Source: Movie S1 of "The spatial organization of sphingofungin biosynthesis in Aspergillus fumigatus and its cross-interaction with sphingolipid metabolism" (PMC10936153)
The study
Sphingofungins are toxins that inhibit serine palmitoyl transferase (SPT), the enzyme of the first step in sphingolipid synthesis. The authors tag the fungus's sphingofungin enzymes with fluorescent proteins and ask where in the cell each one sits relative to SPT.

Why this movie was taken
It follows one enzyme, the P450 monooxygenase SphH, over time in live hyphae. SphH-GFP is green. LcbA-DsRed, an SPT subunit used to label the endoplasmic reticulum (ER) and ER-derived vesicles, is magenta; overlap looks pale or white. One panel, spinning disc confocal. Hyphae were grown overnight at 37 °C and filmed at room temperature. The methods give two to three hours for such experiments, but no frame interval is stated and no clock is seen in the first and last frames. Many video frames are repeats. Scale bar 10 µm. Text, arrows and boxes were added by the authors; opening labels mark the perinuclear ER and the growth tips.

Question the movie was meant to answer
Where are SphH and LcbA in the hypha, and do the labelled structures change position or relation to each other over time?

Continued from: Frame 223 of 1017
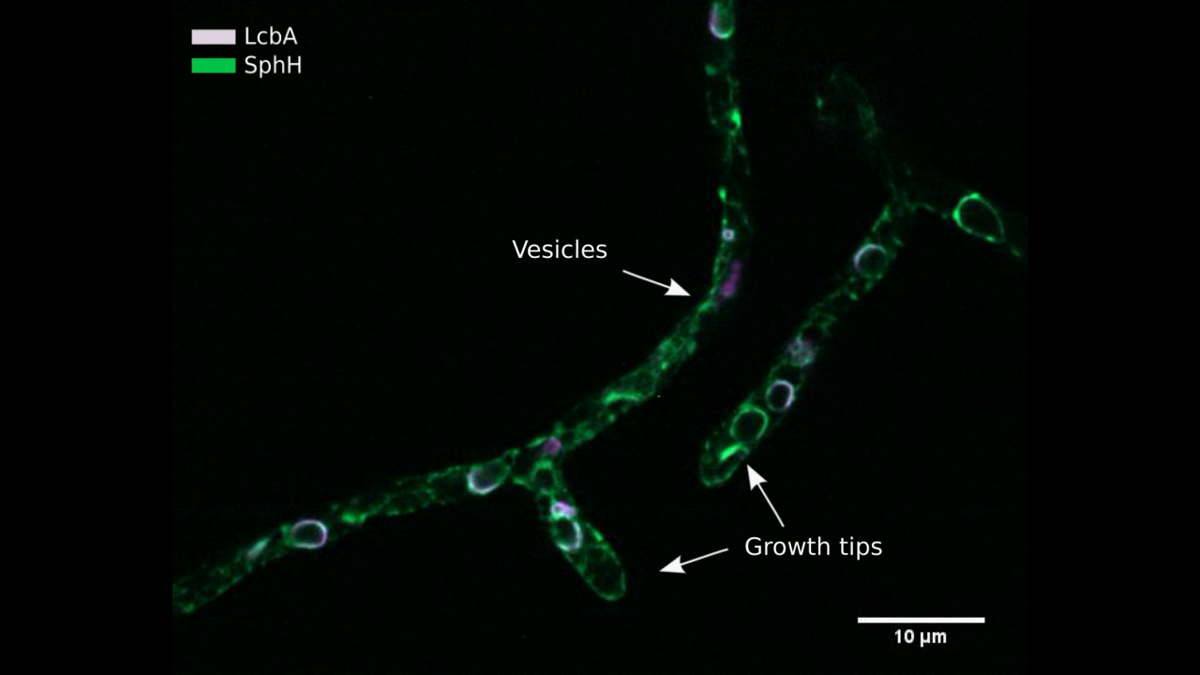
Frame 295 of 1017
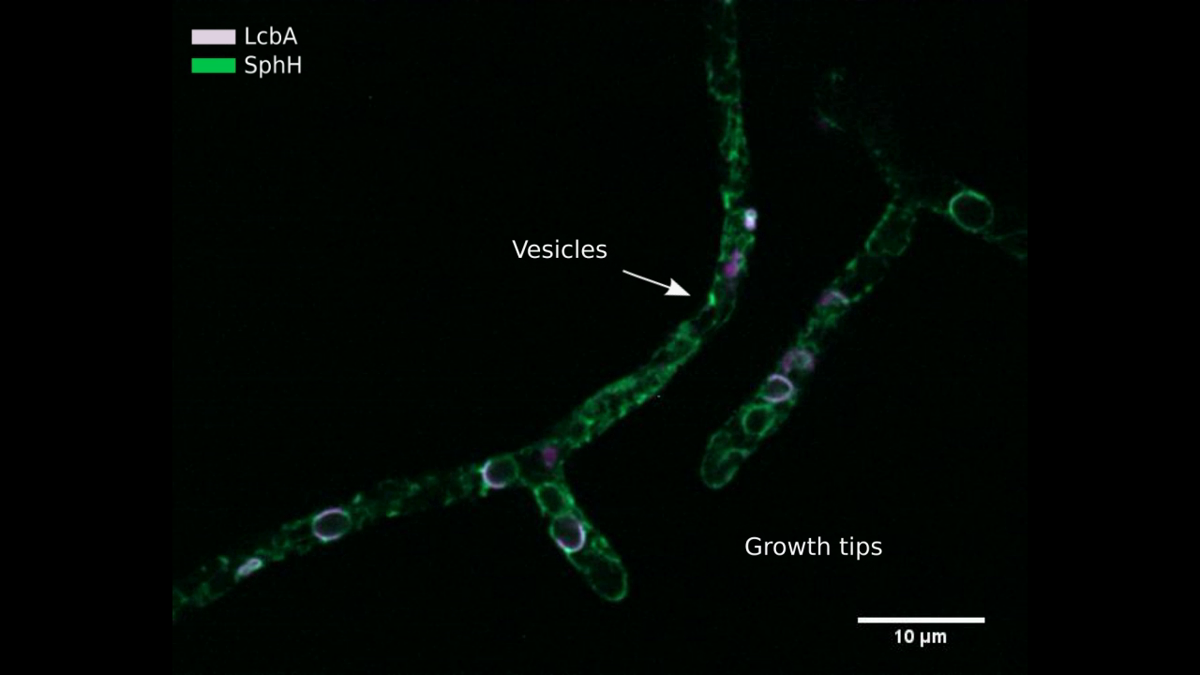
The branch appears to take in a second nucleus, as a growing compartment needs. The SphH-only ring at its entrance sharpens into a closed oval and advances about 1.5 µm toward the resident nucleus, favouring a nucleus over an ER loop. In the other hypha, the rear nucleus moves about 4 µm tipward, mostly late; the one ahead closes up by about 1.5 µm and the front two barely shift, so transport remains independent.

Behind that hypha's tip, the dense SphH bar dwindles into curved strands, probably an ER sheet unfolding into the network, although tilting or leaving focus remains possible. The branch-base body opens into a hollow mixed ring beside the envelope, then disappears mid-interval; having returned before, it cannot be called fused. The outermost nucleus's abandoned tail also becomes a compact, hollow mixed body, supporting its detachment.

Past the bend, the mixed vesicle is now two small vesicles, both carrying SphH and LcbA, which travel about 2 µm farther from the branch. The LcbA patch briefly brightens with mixed regions, then dims, so my two-kinds reading is less secure, since focus may hide SphH. Neither tip clearly advances.

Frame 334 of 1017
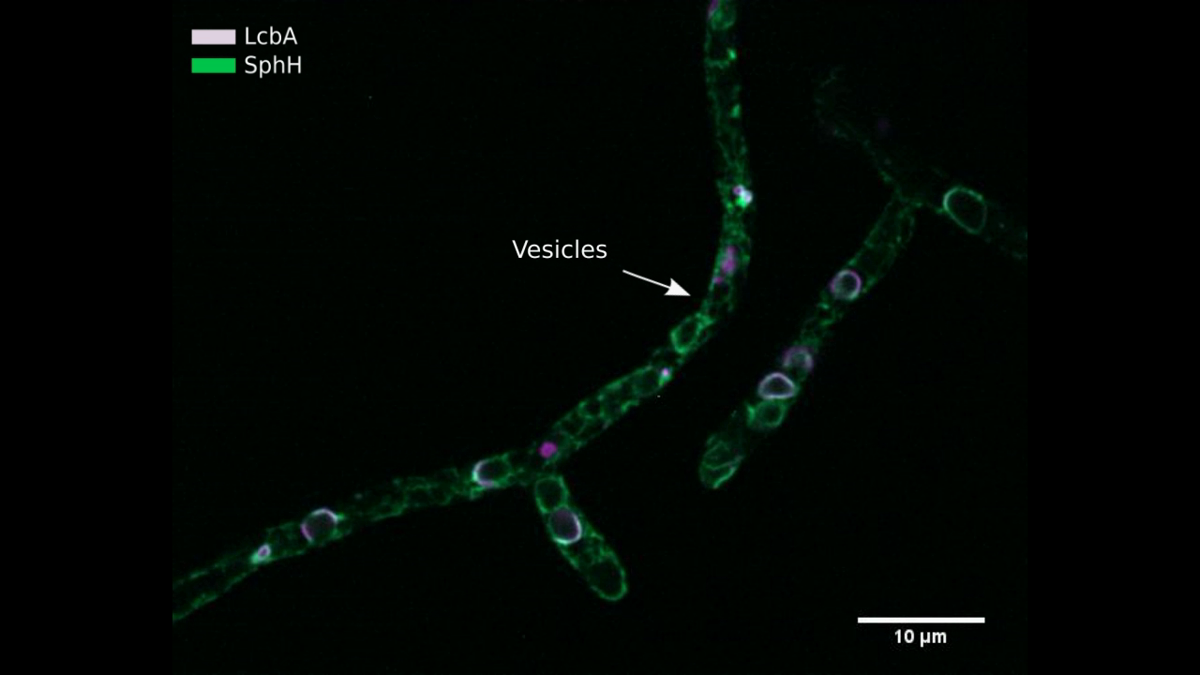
Neighbouring nuclei press together without visibly sharing SPT. In the neighbouring hypha, the SphH-only nucleus shifts about 1 µm back from the tip and rounds up against an LcbA-rich envelope, which flattens on the facing side. Each keeps its own labelling, so contact has not visibly connected their membranes. Farther back, an LcbA arc becomes a full mixed ring, probably by entering focus, as its nucleus edges back from the tip.

At the bend, a SphH-only envelope sharpens and then stays, probably a nucleus returning to focus. A small LcbA body nearby brightens, then looks mixed. Farther from the branch, the two mixed vesicles stay almost 2 µm apart for most of the interval, then close up until they touch. One is a small hollow ring carrying both signals; the other has a bright SphH strand against it, leaving contact as plausible as shared membrane there. The detached body gradually moves about 1 µm toward the outermost nucleus, so separation did not strand it.

Behind the neighbouring tip, SphH strands regroup into curved, roughly parallel folds, weakening my sheet-unfolding reading. The branch's second nucleus stays near its entrance, and neither tip clearly advances.

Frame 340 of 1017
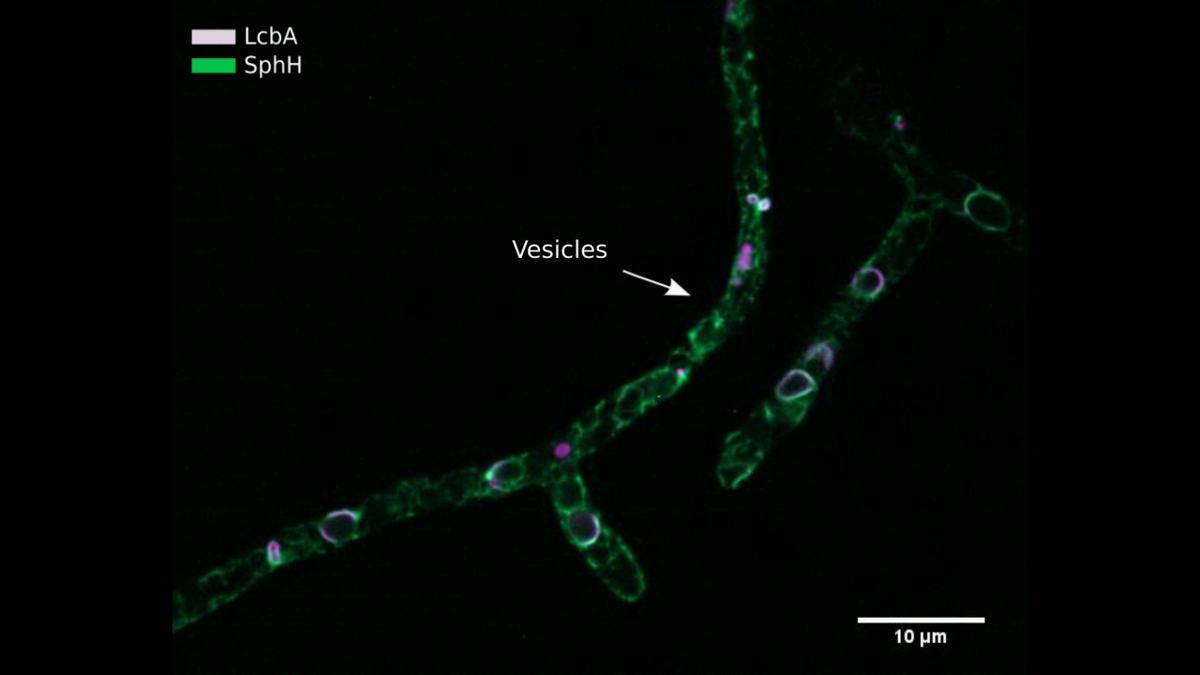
The bend vesicles now give better evidence that SphH and LcbA can share a vesicle membrane. The touching mixed pair resolves into two hollow rings, each carrying both signals around a dark lumen, and they stay side by side. This shifts me from contact toward shared membrane, although a tight SphH-ER wrapping remains possible. The nearby LcbA patch stays SphH-poor even as it breaks into beads, so vesicle composition still differs locally.

Nuclei barely move relative to one another: both hyphae jump sideways together by about 1.4 µm between two successive images, which is a stage or specimen shift, not transport. The SphH-only nucleus in the neighbouring hypha loses its clear outline in that same step, while the LcbA-rich envelope pressed against it becomes less flattened. A changed optical section explains this better than released pressure, and LcbA still does not visibly spread between them. Neither tip clearly advances.

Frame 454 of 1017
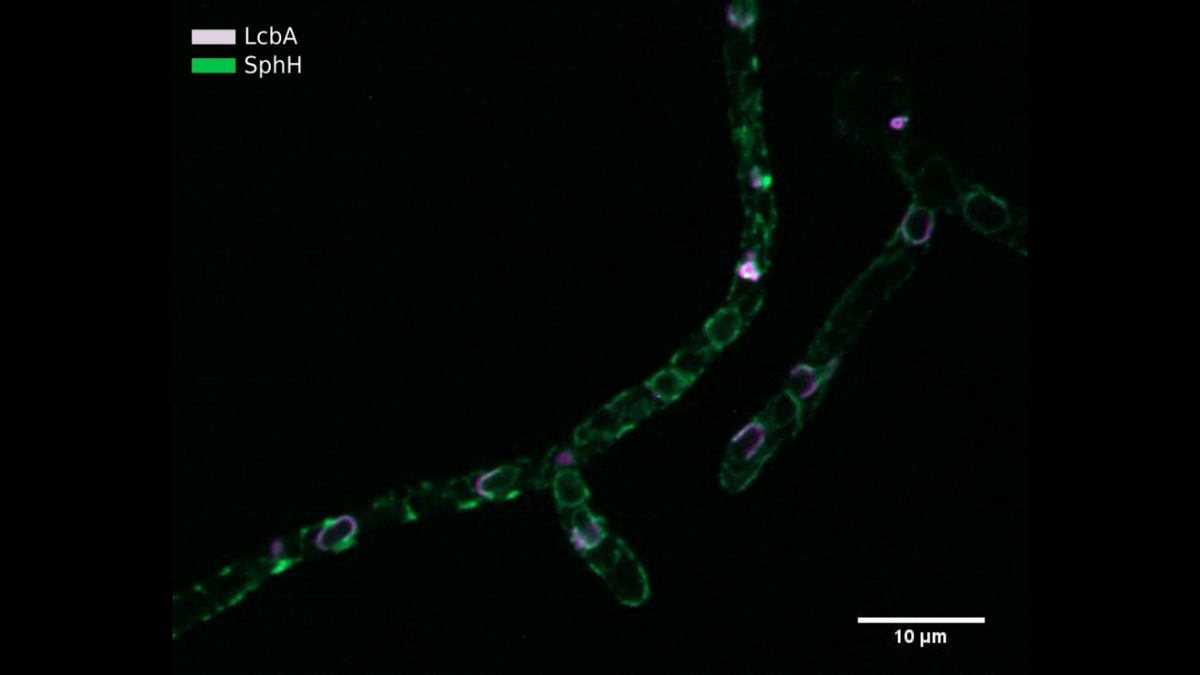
Nuclei in the neighbouring hypha move apart in opposite directions, the strongest evidence so far against a single bulk flow carrying them. The front LcbA-rich nucleus travels about 6 µm tipward, mostly after a slow start, while the rear one goes about as far back toward the hyphal junction in steps. Opposing microtubule motors probably drive this. The front nucleus appears to pass the SphH-only one it had pressed against, since a SphH-only oval now lies behind it. Each still keeps its labelling. The middle envelope turns from crescent to grazed disc, then to a ring with an LcbA arc.

At the bend, the mixed rings lose their matched look, ending as a faint LcbA-bearing body beside a bright SphH spot. The LcbA patch repeatedly beads and compacts, then shows strong SphH overlap. That overlap appears in one step at the end, just as envelopes throughout the field change section together, so a focus shift probably exposed SphH already there; it is not evidence of recruitment.

SphH strands in the lower parent hypha become short bright patches, through ER reorganisation or focus. Neither tip clearly advances.

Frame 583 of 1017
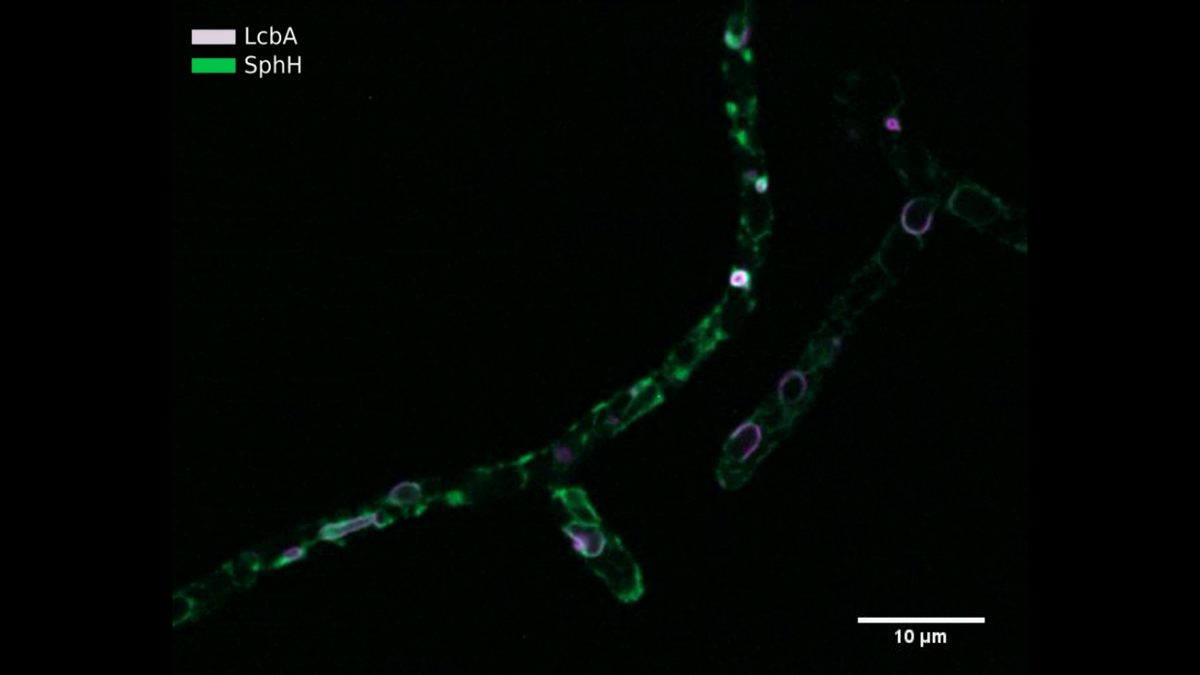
Nuclei on the parent hypha converge and deform strongly after a lull. The LcbA-rich neighbour holds position, then travels about 7 µm away from the branch, all of it late. The outermost nucleus first moves 3–4 µm the same way, overlapping the detached mixed body, then reverses and draws out into a thin rod about 7 µm long, which shortens to about 5 µm and leaves that body behind. In an oomycete, microtubule-dependent movement also stretches nuclei (PMC6775453), so pulling is likely; mitotic elongation cannot be excluded without a chromatin marker. The second branch nucleus also becomes angular at the end.

Elsewhere traffic stops. In the neighbouring hypha the nuclei settle early and then barely move, and the upstream arm is nearly still in the second half.

Two small LcbA bodies, one at the far-arm envelope and one almost 3 µm nearer the branch, fade in and out separately, so focus and not exchange explains their flicker.

At the bend, the patch becomes one body with an LcbA-rich centre and mixed rim, through fusion or overlap. Upstream, SphH strands gather into bright patches. In *A. nidulans*, reductive stress aggregates peripheral ER, whereas mitosis leaves it unchanged (PMC3691152), so stress is possible. Neither tip clearly advances.

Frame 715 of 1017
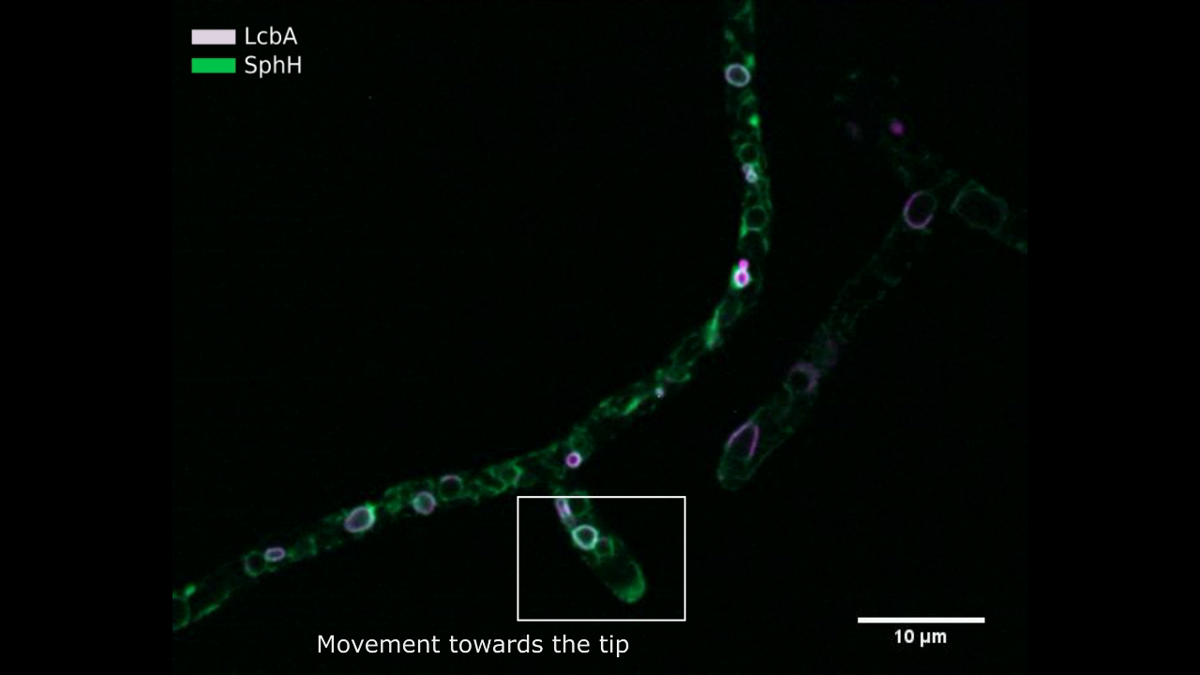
The parent hypha and its branch have probably just gone through mitosis, with several nuclei dividing together. The rods and angular envelopes give way, largely by mid-interval, to many small round rings, often about 2 µm across, along both arms and in the branch. Early on, a small LcbA-bearing ring separates from the outermost rod and ends about 6 µm nearer the branch, while the rod shortens to an oval. It could be a daughter nucleus or the nucleolar remnant that double pinching leaves in *A. nidulans* (PMC3691152). The uppermost envelope stretches, shifts about 4 µm toward the branch and rounds up smaller. Without a chromatin marker some rings could be rounded ER or vacuoles. The neighbouring hypha keeps its large envelopes, arguing against a focus change, but its organelles have stopped moving, so it cannot rule out stress.

LcbA stays unequal: some new rings are SphH-only, others mixed. In the branch, the LcbA-bearing envelope stretches toward the entrance, becomes hairpin-shaped, then rounds up and shifts 1–2 µm tipward, while smaller SphH rings appear ahead of it. SphH stays concentrated beneath the apex, but the tip does not clearly advance.

A small LcbA body meets the bend body without visibly merging.

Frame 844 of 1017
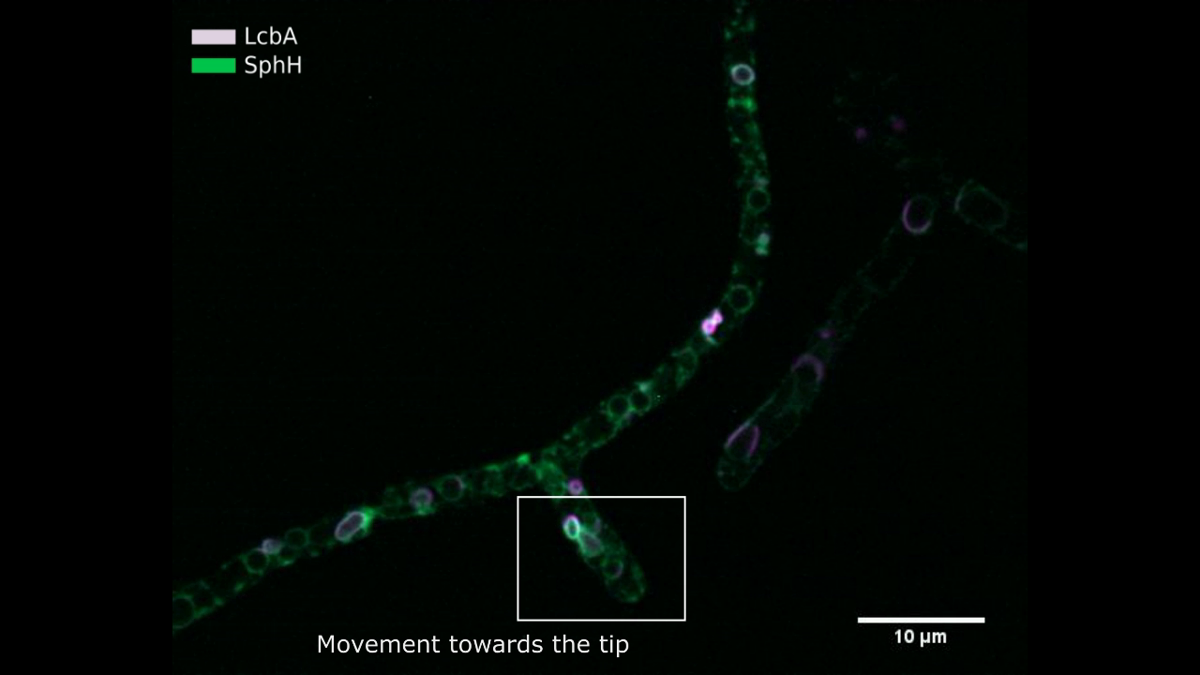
Part of the upstream arm's organelles now drift together toward the branch, the clearest shared transport so far. After edging back, the LcbA-rich bend body travels nearly 6 µm, slowing gradually. A SphH-only ring behind it covers about 7 µm, and another ring and the mixed vesicle pair follow by 4–6 µm. Cytoplasmic flow could carry them, but the drift is confined to about 15 µm of hypha: the uppermost nucleus stays put, and so does a small LcbA body some 7 µm nearer the branch. Local motors or anchoring must therefore also act. The bend body keeps its LcbA-rich partner and is joined by a smaller body, yet their lobes rearrange without visibly merging.

The junction body enters the branch in one mid-interval step of about 1.5 µm, then lingers at its mouth. Further in, a small ring advances about 2 µm tipward and looks more mixed. The subapical SphH concentration weakens, but the tip does not clearly advance.

Upstream SphH patches give way to paired round rings under 2 µm across, consistent with postmitotic nuclei. ER outlining vacuoles could look similar, so division remains unproven. The hairpin envelope becomes a bright mixed ring touching its larger neighbour.

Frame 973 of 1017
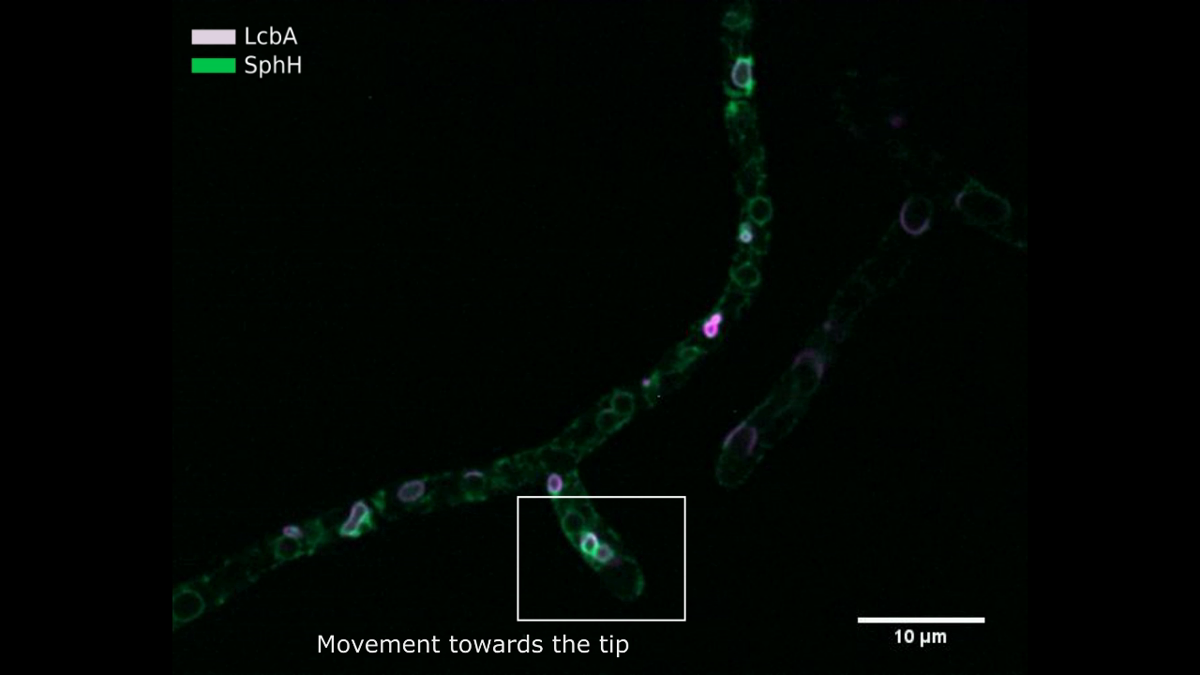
The branch now carries ER-derived compartments tipward, as the authors' label indicates. The bright mixed ring and its partner, either envelopes or vesicles, first slip back slightly, then move 2–3 µm toward the apex, mostly late, for a net gain of about 1.5–2 µm. Both retain SphH and LcbA around dark lumens and stay together; the trailing one briefly resolves into two touching rings. A fainter LcbA-bearing ring ahead of them nears the apex, then drifts back, so traffic runs both ways. A SphH-only ring ends behind them, so mixed and SphH-only membranes share the branch. The tip does not clearly advance, so this is internal transport, probably motor-driven, without visible growth.

The shared drift upstream has ended: the bend body edges back, then returns, its lobes rearranging without dispersing. On the lower parent hypha, an LcbA-arc ring steps nearly 2 µm toward the branch while its neighbour moves away before partly returning, which bulk flow cannot explain. The large mixed envelope there becomes dumbbell-shaped late, through pulling or possibly division.

At the branch mouth, the LcbA body blurs, vanishes and probably reappears across the hypha with a mixed rim, so focus still governs its apparent SphH content.

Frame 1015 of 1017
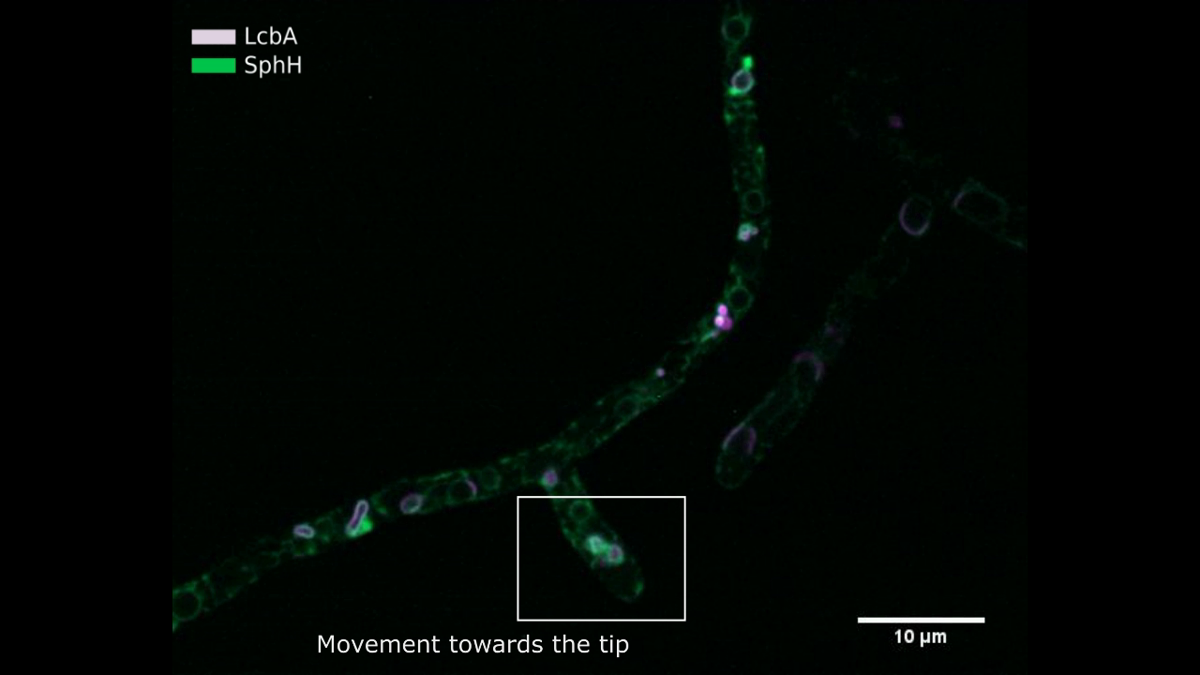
The branch's tipward transport nearly stalls as the movie ends. The mixed pair advances less than 1 µm and stays together, carrying SphH and LcbA, although its rings blur at the end. The SphH-only ring behind it slips about 1 µm back toward the entrance, so these compartments move separately, and the tip does not clearly advance.

Upstream, the bend body and the small LcbA body move about 1 µm away from the branch, while a SphH-only ring travels nearly 2 µm toward it. Opposed movement favours local motors over flow. The bend body spreads into at least three lobes, then regroups, probably as clustered vesicles that touch without fusing. On the lower parent hypha, the dumbbell envelope narrows into a rod with SphH-rich ER at one end, but has not split, leaving division there unproven. In the neighbouring hypha, now faint in both labels, nuclei remain still.

Across the movie, SphH and LcbA repeatedly share envelopes and vesicles, yet SphH-only membranes persist: their overlap is lasting but partial, and in the parent hypha and its branch the compartments carrying them remain mobile.

